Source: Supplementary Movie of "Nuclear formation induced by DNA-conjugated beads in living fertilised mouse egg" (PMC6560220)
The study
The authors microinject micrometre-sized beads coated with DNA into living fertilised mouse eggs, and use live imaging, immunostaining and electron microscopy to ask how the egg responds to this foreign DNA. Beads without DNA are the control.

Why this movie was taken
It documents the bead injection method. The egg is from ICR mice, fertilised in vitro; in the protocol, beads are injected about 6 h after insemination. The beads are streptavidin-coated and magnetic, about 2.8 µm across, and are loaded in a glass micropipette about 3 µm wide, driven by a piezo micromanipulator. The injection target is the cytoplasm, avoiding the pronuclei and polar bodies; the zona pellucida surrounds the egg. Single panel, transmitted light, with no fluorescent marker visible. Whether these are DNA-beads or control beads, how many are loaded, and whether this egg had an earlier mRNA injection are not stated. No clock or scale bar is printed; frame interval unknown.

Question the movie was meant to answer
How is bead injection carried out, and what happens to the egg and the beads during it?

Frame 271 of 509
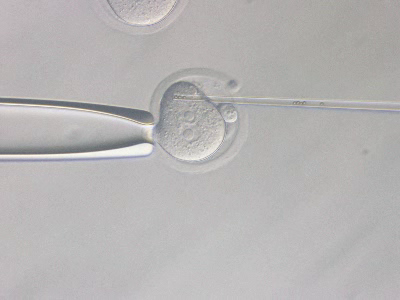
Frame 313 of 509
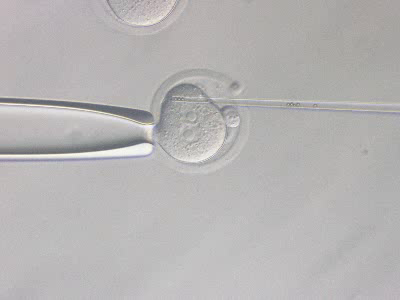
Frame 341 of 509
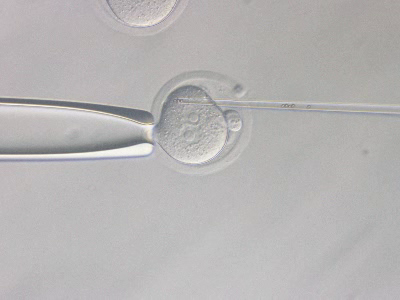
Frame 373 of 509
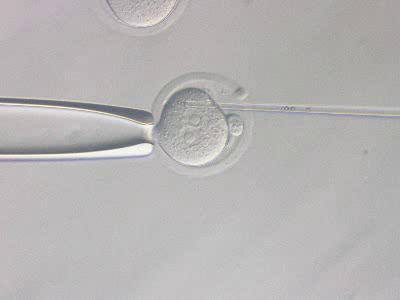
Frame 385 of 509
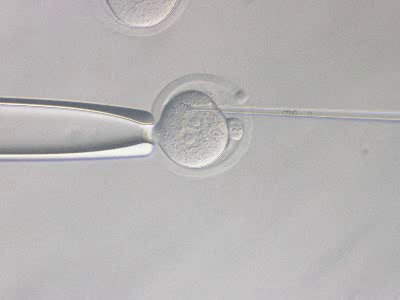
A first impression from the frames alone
Sudden outward spring of the egg surface with a local retreat of the leading beads while the needle is still. Seen (notes from closely spaced frames, consistent with 291 against 305): at about frame 294 the flank and polar body spring outward by a small fraction of the egg diameter within about three frames, and the leading beads move back by about one bead width although the rear beads do not. Inference: the stretched membrane pocket breaks at the tip, releasing tension and letting cytoplasm press into the mouth. The rear beads staying still argues against simple suction, but a compressible or leaky pipette column, or slip of the fold along the glass, remains possible. If real, bead recoil is a label-free sign of membrane rupture.

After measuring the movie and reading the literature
Beads recoil as needle probably pierces an egg
In one mouse egg, while a deeply inserted needle held still, the egg surface sprang outward and the three beads at the needle's mouth slid back about 4 micrometres while beads farther up the needle stayed put, most likely because the egg membrane had just broken.

What could not be tested comes first: the movie has no piezo, pressure or dye record, and it is the paper's only movie. Everything below rests on one event in one egg.

The needle has dimpled the egg deeply and stopped. Three beads sit just behind its mouth; a second group waits about 120 pixels back. At frame 294 the surface beside the shaft steps outward 0.88 pixel in two frames, the largest such step in frames 226-330 and about seven times the usual spread. Polar body and upper pronucleus follow; lower pronucleus, holding pipette and needle mouth do not. Beads 1 and 2 slide back about 4 pixels, about 3.6 micrometres, over ten frames by two methods; bead 3 about 3 pixels by one method only. The rear beads move no more than 0.1 pixel until fluid is driven forward from about frame 301-303. The observation is confirmed, but the bead retreat is slower than the surface step.

Some measurements go against a tidy story. The surface was already creeping outward by 0.85 pixel between frames 278 and 289, so the fold was relaxing before the event. The beads stayed still during that creep, so surface motion alone does not move them. Which bead moved first is not secure: two methods put bead 1 ahead, template tracking does not.

The best explanation is that the membrane broke at the mouth at about frame 294 and tension release pushed material into the mouth. Fluid is then driven forward, and the beads leave the mouth and remain in the cytoplasm when the needle is withdrawn, so the membrane was open by then; that it opened at 294 is inferred. Simple suction should have moved the rear beads by about 3 pixels, because the bore widens only from about 5 to 6 pixels, and those beads later moved freely. Slip of the fold, a direct piezo jolt, or a relaxing membrane plug are less likely but remain open. In frames 90-111 at the zona bead spacing was steady, but pulses are unmarked and the beads were far from the mouth, so this control is weak.

The source paper says only that beads enter through zona and membrane with a piezo manipulator. Its text passages, Figs 1, 2, 5 and 7 and the supplement do not mention recoil. Deep insertion followed by one membrane-breaking pulse is standard, and elastic return after zona penetration is described (PMC7138935). The spring-back is therefore ordinary. What is left as new is the local bead retreat as a possible sign of rupture. Seven searches did not find it, and it needs many injections with dye and a pulse record to matter.

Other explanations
1. Suction through the pipette (0.07). Against: wall-line separation is about 5 px near the mouth (x=185) and about 6 px at x=255-325, so plug flow of 4 px would move the rear beads roughly 3 px; seen no more than 0.1. Rear beads are not stuck: they moved -9.2 px forward by 330. Caveat: beads do not fill the bore and other wall columns could not be read, so the figure is approximate.
2. Compressible phase between the bead groups (0.03). None visible.
3. Fold slipping along the glass without rupture (0.12). For: outward creep from 278 to 289 before the event. Against: beads stayed still during that creep, and slip alone does not move beads inside glass.
4. Piezo pulse jolting the beads, without rupture (0.08). Against: motion decays over about 10 frames and spares the rear group. Control: in frames 90-111 at the zona, where line fits held, first-to-third bead spacing stays about 9.8-10.3 px, whereas it closes from about 8.6 to 7.5 px at the event. Weak: pulses are not marked, and the beads were then about 60 px from the mouth; frames 112-132 were mistracked.
5. Relaxing membrane plug or bead aggregate at the mouth (0.15 within the rupture account): not separable here.
6. Codec, drift or focus artefact (<0.02): mid-GOP onset, fixed structures still.

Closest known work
Nearest opened: PMC7138935 (passages read), human piezo-ICSI: pipette inserted to about 80% of the diameter, a single pulse punctures the oolemma; in conventional ICSI the oocyte instantaneously returns to shape after the zona gives way. Same: stretch, break, elastic return. Differs: human oocytes, the return described is at the zona, no cargo tracking. Left as new: retreat of cargo at the mouth, in one event.
PMC12396638 (passages read): single-pulse oolemma rupture; in conventional ICSI aspiration stops as soon as the oolemma ruptures. No cargo recoil.
PMC12401136 (passages read): propidium iodide and calcium readouts of piezo membrane damage in bovine oocytes.
PMC8446388 (passages read): piezo microinjection of mouse oocytes and embryos; no recoil described.
PMC8875814 (passages read): strain in porcine oocytes up to penetration.
PMC9659053, PMC6357019: passages read; rupture prediction before puncture, and a zebrafish injection review.
Established knowledge, not tested here: operators recognise oolemma breakage by sudden relaxation.

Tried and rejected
Group template tracking of the mouth beads jumped by a bead spacing after 296. Single-bead templates also jumped after about 298. The three-peak fit lost bead 3. First tracking script crashed. Dirt-speck tracking failed. Zona-phase control run twice: spacing steady at 90-111, unusable at many other frames. Shaft vibration at 280-315 did not reveal a pulse. Withdrawn from my first draft: that bead motion runs strictly from the mouth inward, and that nothing relaxed before frame 294. Seven searches found no report of cargo recoil; only openly licensed papers were reachable.

